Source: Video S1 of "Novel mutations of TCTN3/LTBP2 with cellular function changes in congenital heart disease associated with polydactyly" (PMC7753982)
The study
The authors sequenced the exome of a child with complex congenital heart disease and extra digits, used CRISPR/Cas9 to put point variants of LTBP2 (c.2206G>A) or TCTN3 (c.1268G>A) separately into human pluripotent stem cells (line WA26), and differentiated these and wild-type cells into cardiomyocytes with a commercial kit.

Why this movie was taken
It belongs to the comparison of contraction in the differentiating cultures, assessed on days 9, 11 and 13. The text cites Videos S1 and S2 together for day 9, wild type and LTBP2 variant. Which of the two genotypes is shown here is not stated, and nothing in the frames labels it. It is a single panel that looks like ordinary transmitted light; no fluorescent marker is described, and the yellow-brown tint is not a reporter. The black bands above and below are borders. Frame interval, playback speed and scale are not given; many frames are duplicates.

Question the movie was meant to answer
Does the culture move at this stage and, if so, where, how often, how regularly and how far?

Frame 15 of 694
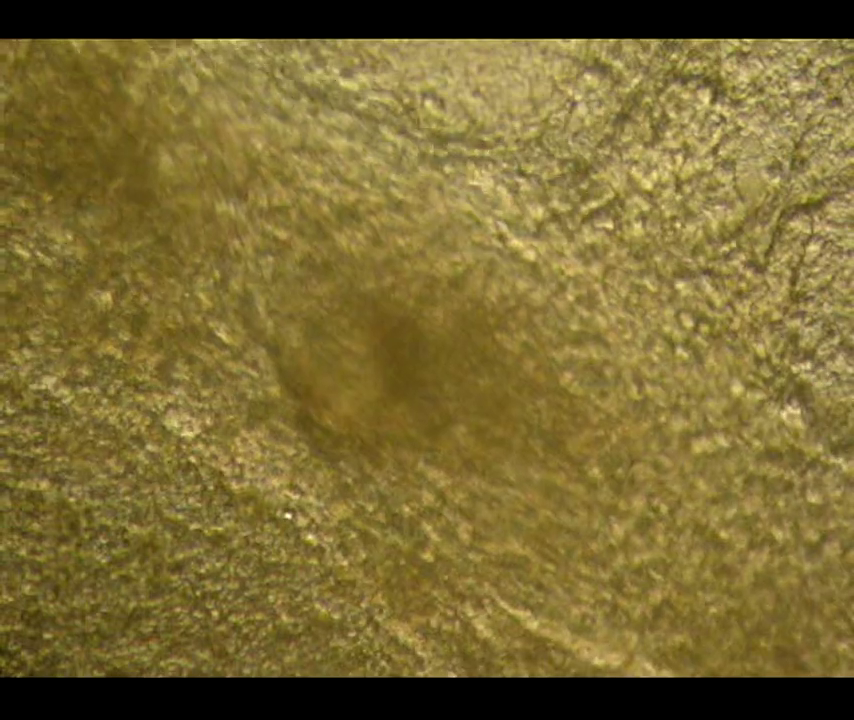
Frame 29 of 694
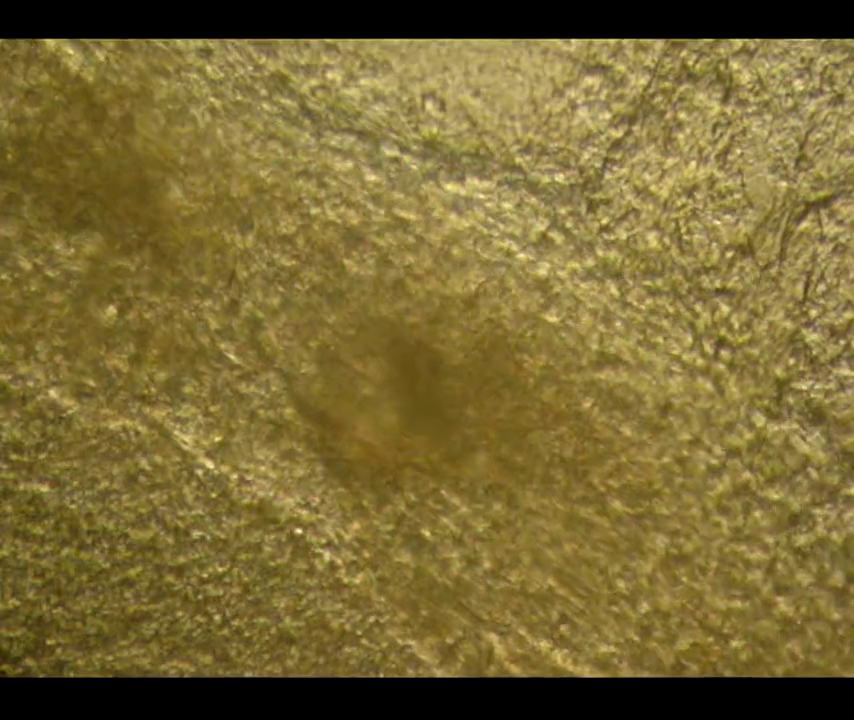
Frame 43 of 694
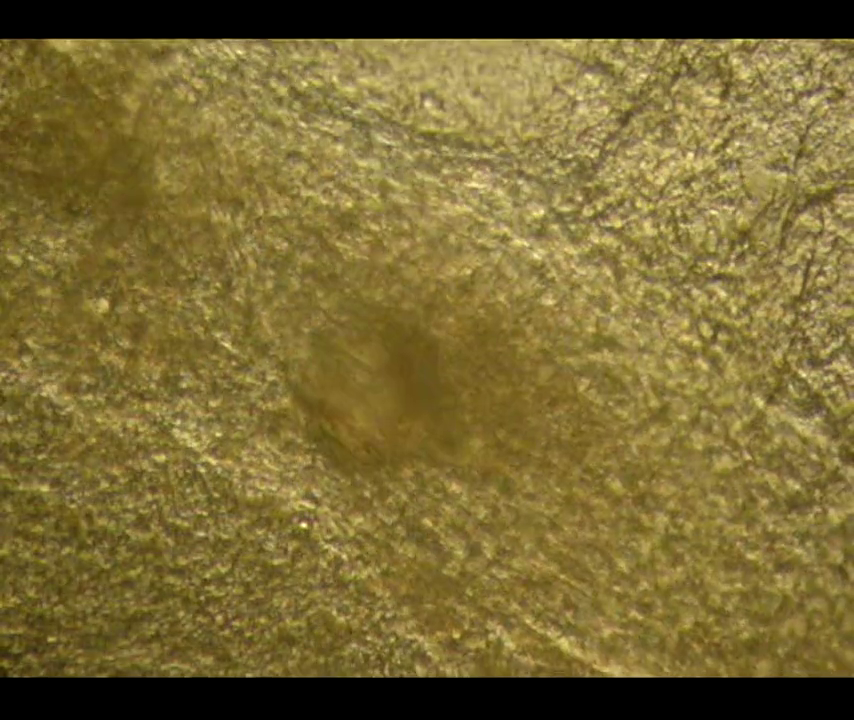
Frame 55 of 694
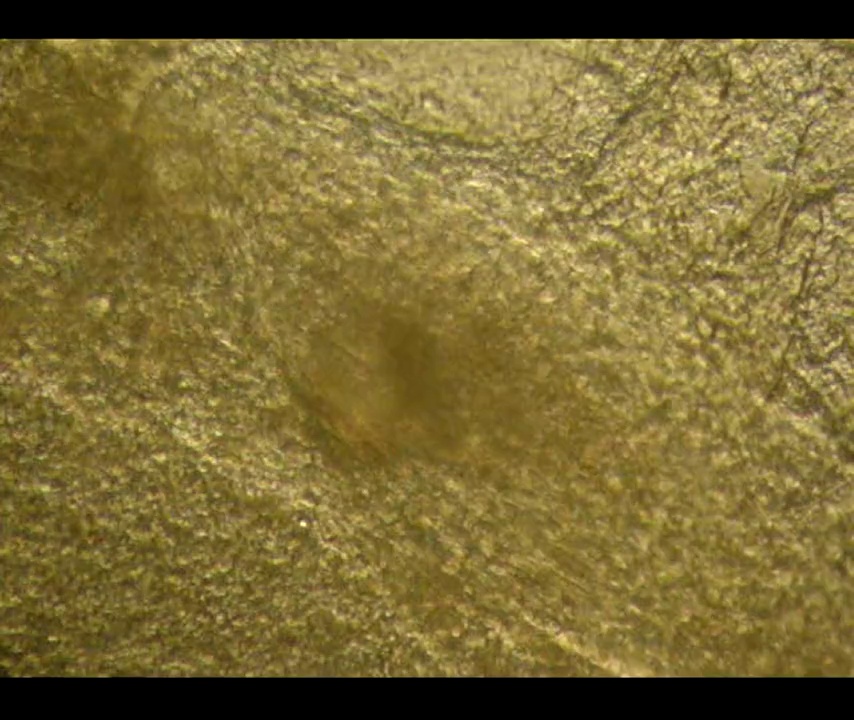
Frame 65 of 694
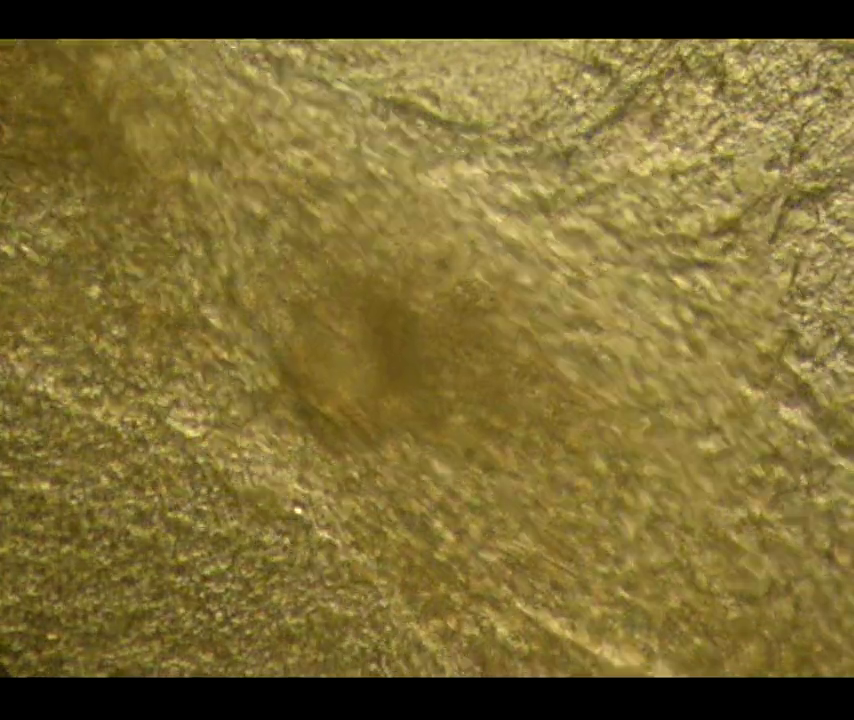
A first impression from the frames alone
The segment between the mounds is stretched at the start of each beat, then squeezed below its resting length: a pre-stretch then late-shortening pattern. Seen: in each pull examined closely the corner mound leads and moves about half as far again as the central mound, so the gap widens. In recoil the corner mound leads again and overshoots furthest, so the gap becomes shorter than at rest before reopening. Established: in dyssynchronously activated hearts, late-activated muscle is stretched by early-activated muscle and shortens afterwards. Inference: this tissue may be a small version of that, with early contractors in or beyond the corner mound and late contractors between or around the mounds. This is more specific than beating or recoil, and it predicts where late activation should lie. Passive squeezing by the returning corner mound remains possible.

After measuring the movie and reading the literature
Beating heart-cell sheet stretches, then over-shortens, each beat
In all 13 beats of one dish of heart cells made from stem cells, tissue between two mounds is first pulled longer by about 6% and then shortens to about 8% below its resting length, but the neighbouring sheet does much the same, and whether late activation, weakness or passive pulling causes it is untested.

The decisive tests of cause, calcium or voltage imaging and pacing from each end, cannot be done on this movie. What follows is one field and 13 beats; the mechanism is inferred.

Each beat begins with an abrupt pull of the sheet up and to the left, then a slower return that overshoots rest. The first reader proposed that the strip between the mounds is stretched, then shortened below rest, like late-activated muscle in a dyssynchronous heart. I tracked texture against each beat's rest state and computed local strain.

The two-phase strain is real. Along its steep main axis the strip lengthens 5-7% and then shortens 7-8% below rest in 13 of 13 beats, against noise of 0.14%. It survives a different fit and stricter matching, and the stretch has begun before the blurred frames. Movement of the mounds themselves is a weaker sign: the gap opens by only 1-5 px before closing by 18-21 of 420 px in 6 beats, and the corner leads by 1.3-1.6 times only early in the pull.

The strip is not unique. The central mound and the tissue beyond it also stretch and then shorten in 13 of 13 beats. But stretch is graded, strip most, in 13 of 13, and of these three regions the strip crosses into shortening last in 12-13 of 13. That favours the reader's idea. Against it, the delay of the strip behind the central mound in half-shortening nearly disappears with another fit, and the order of the near-corner tissue changes completely between methods, so I draw nothing from it.

Active shortening is likely. When the strip returns through rest it is already 5.8% short with 5.5% of its area lost, 13 of 13; a strip simply towed and released would not be. Some stretch is probably passive, because the sheet slides against nearly fixed tissue at lower left. Compression from the corner side is not excluded, although the most distant region shortens first in 13 of 13. Camera row timing does not explain the regional differences.

The exact pattern was not established in the other three movies. S4 shows a related exchange in 4 of 4 beats: one sector shortens slightly, then stretches 5-6% while most neighbours shorten. S2 was indecisive and S3 untrackable.

The source paper reports beat rate only. The nearest work, PMC9299844, describes multiphasic stem-cell monolayers whose weaker cells are modelled as stretched by stronger ones under uniform electrical activity. This movie is a clear, repeatable example of that known kind; late activation and weakness remain unseparated.

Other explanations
1. Passive boundary kinematics: about 50% that it supplies part of the stretch, about 15% for the whole pattern. For: the sheet slides against nearly static tissue at lower left and upper right; border strains swap sign with sliding direction; at peak the largest stretch lies along the lower-left border. Against: strip, central and beyond are about 6% short at zero displacement. Caution: the left-flank patch also fails to return to zero (-2.9%, area -8.0%), so it is not a clean example of passive tissue.
2. Passive squeezing by the returning corner mound or tissue beyond it: about 20%. For: the corner leads the recoil and overshoots furthest, and with the region fit the near-corner crosses to shortening early, which is what a push would give. Against: tissue beyond the central mound, furthest from the corner, shortens before the strip in 13/13 beats.
3. Simultaneous activation with unequal strength (about 30%, contained in the best explanation). PMC9299844 reports it with uniform action potentials. Not separable here from late activation (about 35%).
4. Camera timing, blur or registration: about 5% for shortening, 15% for the size of the stretch. Against: regional differences, stretch already present at t=-2.
5. Stage or focus motion: <3%; lower-left and cell-free upper-right hardly move.

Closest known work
Nearest: PMC9299844 (opened by passages). hiPSC-cardiomyocyte monolayers on rigid plastic or glass show multiphasic contraction differing between neighbouring squares despite identical action potentials; its 1-D model has strong cells shortening while weaker neighbours are stretched, then reversing. Same: stretch/shortening exchange inside a culture. Left as new here: a strain map over one field with a graded stretch and partly robust order of shortening, in a differentiating culture with mounds. That is descriptive, one field.
PMC7511828 (opened by passages): hiPSC-CM sheets where contraction order departs from electrical order; suggests the centre may be passively stretched; pacing site changes contraction order. Differs: stretch suggested around relaxation; no biphasic strain in passages read.
PMC10250274 (opened by passages): early positive then late negative strain peaks follow contraction sequence in dyssynchronous human ventricles; whole heart.
PMC10716988 (opened by passages): early shortening then rebound stretch of early-activated wall; resembles S4's upper-left sector.
PMC8886216 (opened by passages): video analysis of beating cultures; no pre-stretch in passages returned.

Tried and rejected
Tracking with a 20 half-pixel limit: peak motion neared the limit; redone with a moving window. Extreme corner as primary evidence: poor matches and features leaving the frame. Near-corner as last to shorten: withdrawn after a check. Strip as a uniquely stretched segment: rejected. Rolling shutter as sole cause: rejected. Lower-left as a clean negative control: not accepted. S3 block tracking failed; no inference. Genotype from beat rate not attempted, as playback speed is unknown.

